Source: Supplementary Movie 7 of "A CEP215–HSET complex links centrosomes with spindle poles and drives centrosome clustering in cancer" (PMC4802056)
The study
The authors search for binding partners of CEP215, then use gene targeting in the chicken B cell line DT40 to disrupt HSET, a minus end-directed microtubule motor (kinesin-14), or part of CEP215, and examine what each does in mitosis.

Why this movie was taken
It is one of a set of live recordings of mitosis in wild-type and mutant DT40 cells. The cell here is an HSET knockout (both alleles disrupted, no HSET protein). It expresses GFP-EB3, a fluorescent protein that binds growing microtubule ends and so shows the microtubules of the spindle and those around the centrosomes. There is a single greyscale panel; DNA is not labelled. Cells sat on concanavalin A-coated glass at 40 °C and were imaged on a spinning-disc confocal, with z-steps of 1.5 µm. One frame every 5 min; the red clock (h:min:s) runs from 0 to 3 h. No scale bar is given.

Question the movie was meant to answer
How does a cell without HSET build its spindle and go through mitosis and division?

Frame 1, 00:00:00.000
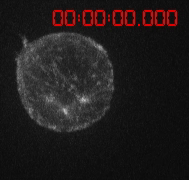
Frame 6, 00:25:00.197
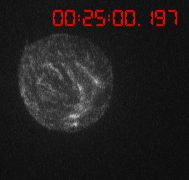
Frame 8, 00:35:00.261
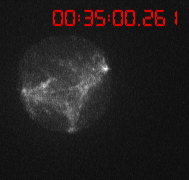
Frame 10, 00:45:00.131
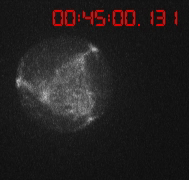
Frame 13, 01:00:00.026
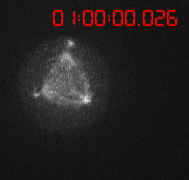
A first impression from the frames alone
The gap at the poles opens because the spindle body shrinks inward; the foci were already at the cortex. Seen: at 0:35 each arm already reaches a focus at the cell edge. At 0:40-0:45 the foci are still at or near the edge, while the microtubule body has become compact and its corners lie further inside, at two sites joined by thin links. Inference: detachment may happen when dynein-NuMA or other contraction pulls minus ends inward and the unanchored foci are left behind. Cortical pulling that moves foci outward, which my notes favoured, is then not needed, although cortical anchoring may hold the foci. Centrosome separation is expected without an HSET-CEP215 link; which part moves first is the less expected point.

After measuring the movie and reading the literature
One spindle corner retracts, leaving its centrosome behind
In one cell lacking the motor HSET, one of three spindle corners drew inward while the bright spot at its end, probably a centrosome, stayed near the cell edge; the other two corners, and other mutant cells, did not clearly show this order.

A mitotic centrosome normally sits at its spindle pole. The source paper shows that chicken cells lacking HSET often lose this contact. The first reader asked which part leaves first.

What could not be tested comes first. The movie is flattened, has one frame per 5 minutes, and marks growing microtubule ends, not centrioles or pole ends. It contains no perturbation of dynein, NuMA or actin. I did not run the tip measurement on wild type. The one other HSET knockout that can speak to order, s7, goes against the claim.

The bright foci, probably centrosomes, lie near the cell edge at 0:35: 8, 7 and 3 pixels inside a radius of about 49. Two were already that close at 0:30. This half of the observation stands, in projection. The foci are not still: by 0:45 the left moves out by 5 pixels and the upper by 2.5, and the lower moves in by 3.

Tip retraction holds in 1 of 3 corners. At the upper corner it appears in all four analysis settings, by 3 to 9 pixels at 0:45 and more at 0:50, although two settings show none until after 0:40. The left corner shows it in one setting of four. The lower corner does not, and usually has a gap already at 0:35. The body does not shrink in area over these frames; it grows while filling from a star into a triangle, and shrinks only later.

Afterwards the foci lie further inside, and no gap is resolved at 1:05. This is not simply centrosomes trailing the body: at 1:00 the upper tip moves back out before its focus comes in. Thin protrusions persist at that corner to 1:20. Foci also turn by up to 33 degrees between frames, so identity is assumed.

In s7 a focus goes from the body to the edge as the gap grows. In s6, a CEP215 mutant, one focus is at the edge with a gap already open and the other moves outward. Wild type shows no gap by eye. The s5 movie doubles its frames.

The paper reports detachment (Fig 3), names internal and external forces, and finds less detachment when actin is broken (Supp Fig 8). Cortical force therefore cannot be called unnecessary. Loss of NuMA itself detaches centrosomes, so the proposed dynein-NuMA contraction is untested and needs care.

I keep one narrow statement: at one corner of one cell, the gap opened mainly from the spindle side. The cause is unknown, and the order is not shown to be general. Fast 3D tracking with a centrin marker would decide it.

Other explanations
Rivals overlap, so likelihoods do not sum to 100%.
(a) Outward cortical or actomyosin pull, or resistance, opens the gap (about 40%). FOR: cytochalasin D lowers detachment from about 64 to 42% in HSET KO and 33 to 21% in dHBR (Supp Fig 8b; read by eye); one focus each in s7 and s6 moves outward; two foci here move out a little. AGAINST: upper focus moves only 2.5 px while its tip retracts. Both forces can act together.
(b) Tilt or depth change in a flattened view mimics retraction (about 25%). FOR: foci turn up to 26-33 deg per frame, upper tip comes back out at 1:00. AGAINST: cell outline is steady.
(c) EB3-labelled microtubules in the link are lost or dim, with no minus-end movement (about 25%). FOR: EB3 marks plus ends. AGAINST: thin links remain visible at 0:45 and 0:55. Untested.
(d) Poles were never fully attached; arms at 0:35 are early astral bundles and poles form inside later (about 25%). FOR: lower corner has a gap at 0:35. AGAINST: upper arm is continuous with its focus at 0:35. Untested.

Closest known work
Nearest opened: PMC4802056 (source; opened). Same: this cell line, this detachment, internal and external forces named, actin effect. Left as new: only the order at one corner of one cell.
PMC10047693 (passages opened; ASPM review): live asp mutant fly neuroblasts with detached centrosomes moving randomly, explained by failure to hold released microtubules; different gene, no tip-first order in the passages.
PMC5706958 (passages opened): NuMA brings dynactin/dynein activity to minus ends; NuMA knockout spindles are elongated and disorganised with detached centrosomes. So losing NuMA also detaches centrosomes, which does not fit dynein-NuMA pulling as a simple sole cause.
PMC6037482 (abstract in search only): cortical NuMA pulls spindles.
Ten searches showed no report of the order in HSET loss. The fly Ncd and mouse NuMA papers cited by the source (refs 10, 13, 14) were not read, and one attempted NuMA paper was not open, so prior description is possible.

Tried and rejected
First segmentation gave radii of 62-66 px; its edge distances were discarded. Second circle (50-51 px) was 1-3 px too large; replaced by a check. First s6 run failed, rerun downsampled. s5 rejected for timing (doubled frames). Rejected claims: 'all three corners'; body area shrinking at 0:35-0:45; lasting cortical anchoring at one spot; my earlier wording that centrosomes simply follow the body and dock before anaphase (the upper tip goes back out at 1:00, and foci were not tracked after 1:05). A gap of 4.1 px in a check is the mask radius and means none resolved. NuMA paper PMC2686415 not open.

